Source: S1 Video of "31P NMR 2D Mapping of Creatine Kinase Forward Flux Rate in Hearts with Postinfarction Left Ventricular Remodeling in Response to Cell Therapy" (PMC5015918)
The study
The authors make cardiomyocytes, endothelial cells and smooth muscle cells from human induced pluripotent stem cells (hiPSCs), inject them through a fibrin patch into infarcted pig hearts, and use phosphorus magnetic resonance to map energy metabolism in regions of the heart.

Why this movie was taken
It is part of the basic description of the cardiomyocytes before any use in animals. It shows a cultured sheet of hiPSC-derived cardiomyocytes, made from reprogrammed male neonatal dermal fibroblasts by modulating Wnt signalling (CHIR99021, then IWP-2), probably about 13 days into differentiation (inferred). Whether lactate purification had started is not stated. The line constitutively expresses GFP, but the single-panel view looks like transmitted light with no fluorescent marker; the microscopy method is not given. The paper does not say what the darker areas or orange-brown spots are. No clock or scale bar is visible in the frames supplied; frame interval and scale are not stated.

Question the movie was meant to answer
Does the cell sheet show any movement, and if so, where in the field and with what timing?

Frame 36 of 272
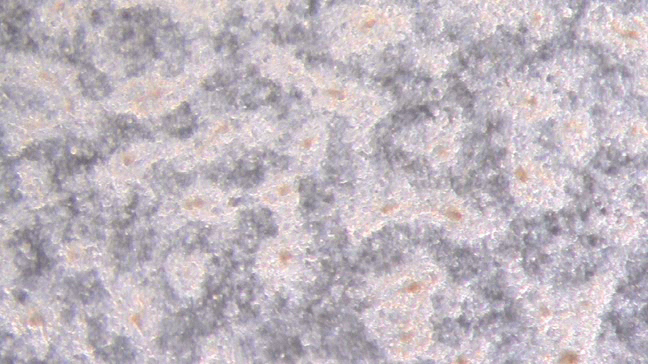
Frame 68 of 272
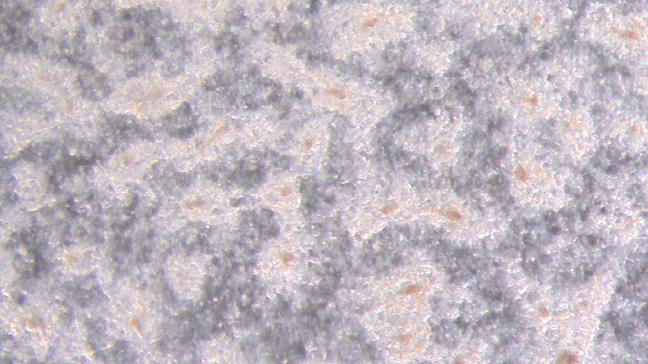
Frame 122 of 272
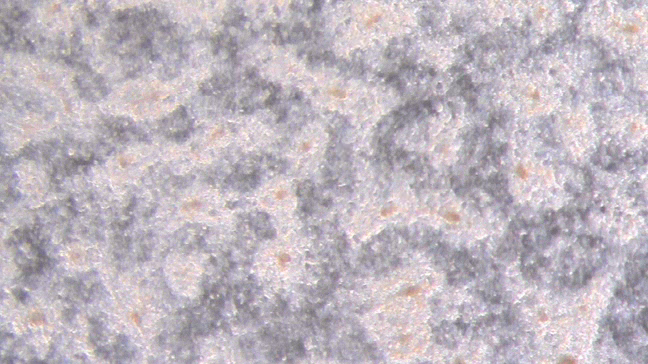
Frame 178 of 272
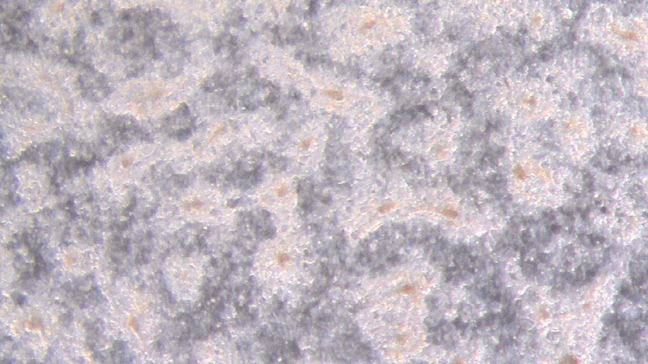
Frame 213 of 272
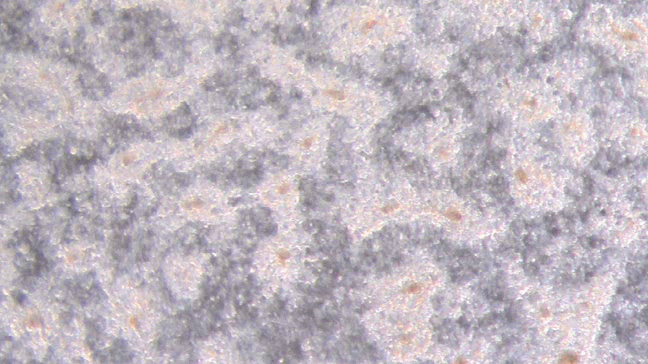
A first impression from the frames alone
Stretch runs along the lower edge against the main wave, suggesting a turning wave or a second focus. Notes: after several beats the stretch remains at the lower centre and then moves right, while the main wave above travels left. These passages recur about every 40-50 frames, not 35-36. Inference: leftward above and rightward below is the geometry of a wave turning around a poorly conducting region near the lower centre. A complete stable rotor would give both limbs the same period, so the slower lower rhythm fits better with intermittent turning, conduction block on some beats, or a separate pacemaking focus. Towing by tissue outside the field is also possible.

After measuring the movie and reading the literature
Two beat rhythms in one heart-cell sheet
In one short movie of a sheet of lab-grown human heart cells, the lower part beats about one fifth slower than the upper part and its movement goes right while the main wave goes left; whether the slow beat has its own pacemaker or is the main wave turning with dropped beats cannot be settled.

The cause is untested: this is one movie, without electrical signal, wider view or cut. What is seen is firm. I tracked the sheet and computed local expansion after removing duplicate frames. A synthetic magnification returned the right sign and size, and a second reference frame gave the same result (r=0.98).

Across 8 timed upper beats and 6 timed lower-right beats, the upper field repeats every 28.6 real frames (35.5 file frames) and the lower right about every 35 (43.6). The slow rhythm explains 62% of the variance at lower right and 8% above; the fast one 7% and 89%. At lower left both are mixed, and at mid left the slow rhythm is not established. The main wave enters at upper right and moves left and down. On 5 of 5 complete lower beats, stretch reaches the lower right 3-9 frames after the bottom centre, but rightward travel is clear only between x=260 and 440; further right it is nearly simultaneous. The phase between the rhythms runs through a full cycle, which excludes a fixed-phase rebound.

The interpretation is partly supported. The reader proposed a turning wave, block, a second focus or towing. A single rotor driving the field is unlikely: periods differ above and below, and the upper rhythm starts at upper right, unaffected by the lower phase. A phase singularity is present, but a two-rhythm model without rotation gives the same number (1.13 against 1.12 per frame). That model was fitted to the same data and misses part of the path, so it shows only that the singularity is not proof of re-entry.

Two readings remain. A separate focus or region outside the frame (about 50%) fits the steady upper rhythm, entry from the left edge, and recurrence at 140.8 rather than 143.1 frames. The main wave turning with dropped beats (about 35%) fits the near 5:4 ratio, the ordered lower intervals, and bands that look linked around the loop. Direct fits do not separate them: 1.35 frames rms for a clock, 1.42 for a Wenckebach model. Towing is weakened by the lack of inward decay.

The paper says only that contractions occur; Figs 1, 2 and 5 show nothing of this. Several activation sites and re-entry in monolayers are known (PMC4452796), as are wavebreaks in hiPSC-CM layers (PMC7210299). Wider-field calcium imaging, then a cut across the lower centre, would decide: a focus keeps its beat, conducted beats stop.

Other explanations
1. Main wave turning at the lower centre with dropped beats (Wenckebach-like, about 5:4): about 35%. For: delays pair as 16, 24, 30, 35, drop, 14 (my pairing); 5 of 5 lower-right beats follow bottom stretch; some fast waves visibly run into the lower centre and then right (frames 18-40, 160-182); the loop bands look linked on most beats. Against: recurrence 140.8 against 143.1; bottom stretch at 104 comes before the nearest fast wave at left (106), and at 139 nearly with it (138). One super-cycle cannot settle it.

2. Passive towing by slow-beating tissue outside the field: about 10%. For: near-simultaneous movement from x=440 to 640; double stretches at lower centre (22/35, 194/208). Against: no inward decay (0.019 at y 360, 0.026-0.036 at y 260-340). It still needs a slow source.

3. One rotor driving the whole field: about 5%. For: one +1 singularity in the lower half for most of the movie, none in a one-rhythm model, linked loop bands. Against: different periods above and below; upper wave starts at upper right; the singularity leaves at left at about frame 82 and another appears at right at about 102. A no-rotor two-rhythm model gives 1.13 singularities per frame against 1.12. Limits: that model's phases and boundary were fitted to the same data, and it misses back-and-forth excursions of about 50-80 px in the real path.

4. Fixed-phase rebound, stage drift or encoding artefact: under 1%.

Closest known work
Nearest opened: PMC4452796 (passages): neonatal rat monolayers, calcium mapping; 1.3-2.8 activation sites per 20 mm dish, changing origins, spontaneous re-entry, related to connexin 43. Same: several spontaneous sources in one monolayer. Different: rat, whole dish; passages read do not describe two simultaneous steady periods.
PMC7210299 (passages): hiPSC-CM layers under pacing; heterogeneous samples show wavebreaks, singular points and frequency mismatch with the stimulus. Different: paced and re-plated.
PMC7511828 (passages): label-free motion vectors in hiPSC-CM sheets, propagation from one region, possible passive stretch. Different: one rhythm in passages read.
Not opened: PMC7070090 (re-entry in hiPSC-CM rings), PMC12900431 (phase resetting and entrainment).
Left as new: only this instance, measured without dye in one young unpaced sheet: two simultaneous periods near 5:4 and opposite directions.

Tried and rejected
Phase singularity as proof of re-entry: found, not diagnostic, though the comparison model was fitted to the same data. Clock against Wenckebach fits: undecided. Loop kymograph: undecided, since two opposed rhythms can also give linked bands (inference). Duplicate frames as the cause: removed, difference stays. Reference-frame dependence: none. Control second periods of 23, 26 and 41 frames raise the lower-right fit only to 0.10-0.11 against 0.77 with 35; 47 gives 0.25. In lower left and mid left, however, a 47-frame second period gives 0.56 and 0.71 against 0.66 and 0.64, so the slow rhythm is not established at mid left. Dark/bright boundary: no mean difference. Which half of the strain pulse is contraction: undecided. Speed in mm/s: no scale or frame rate.

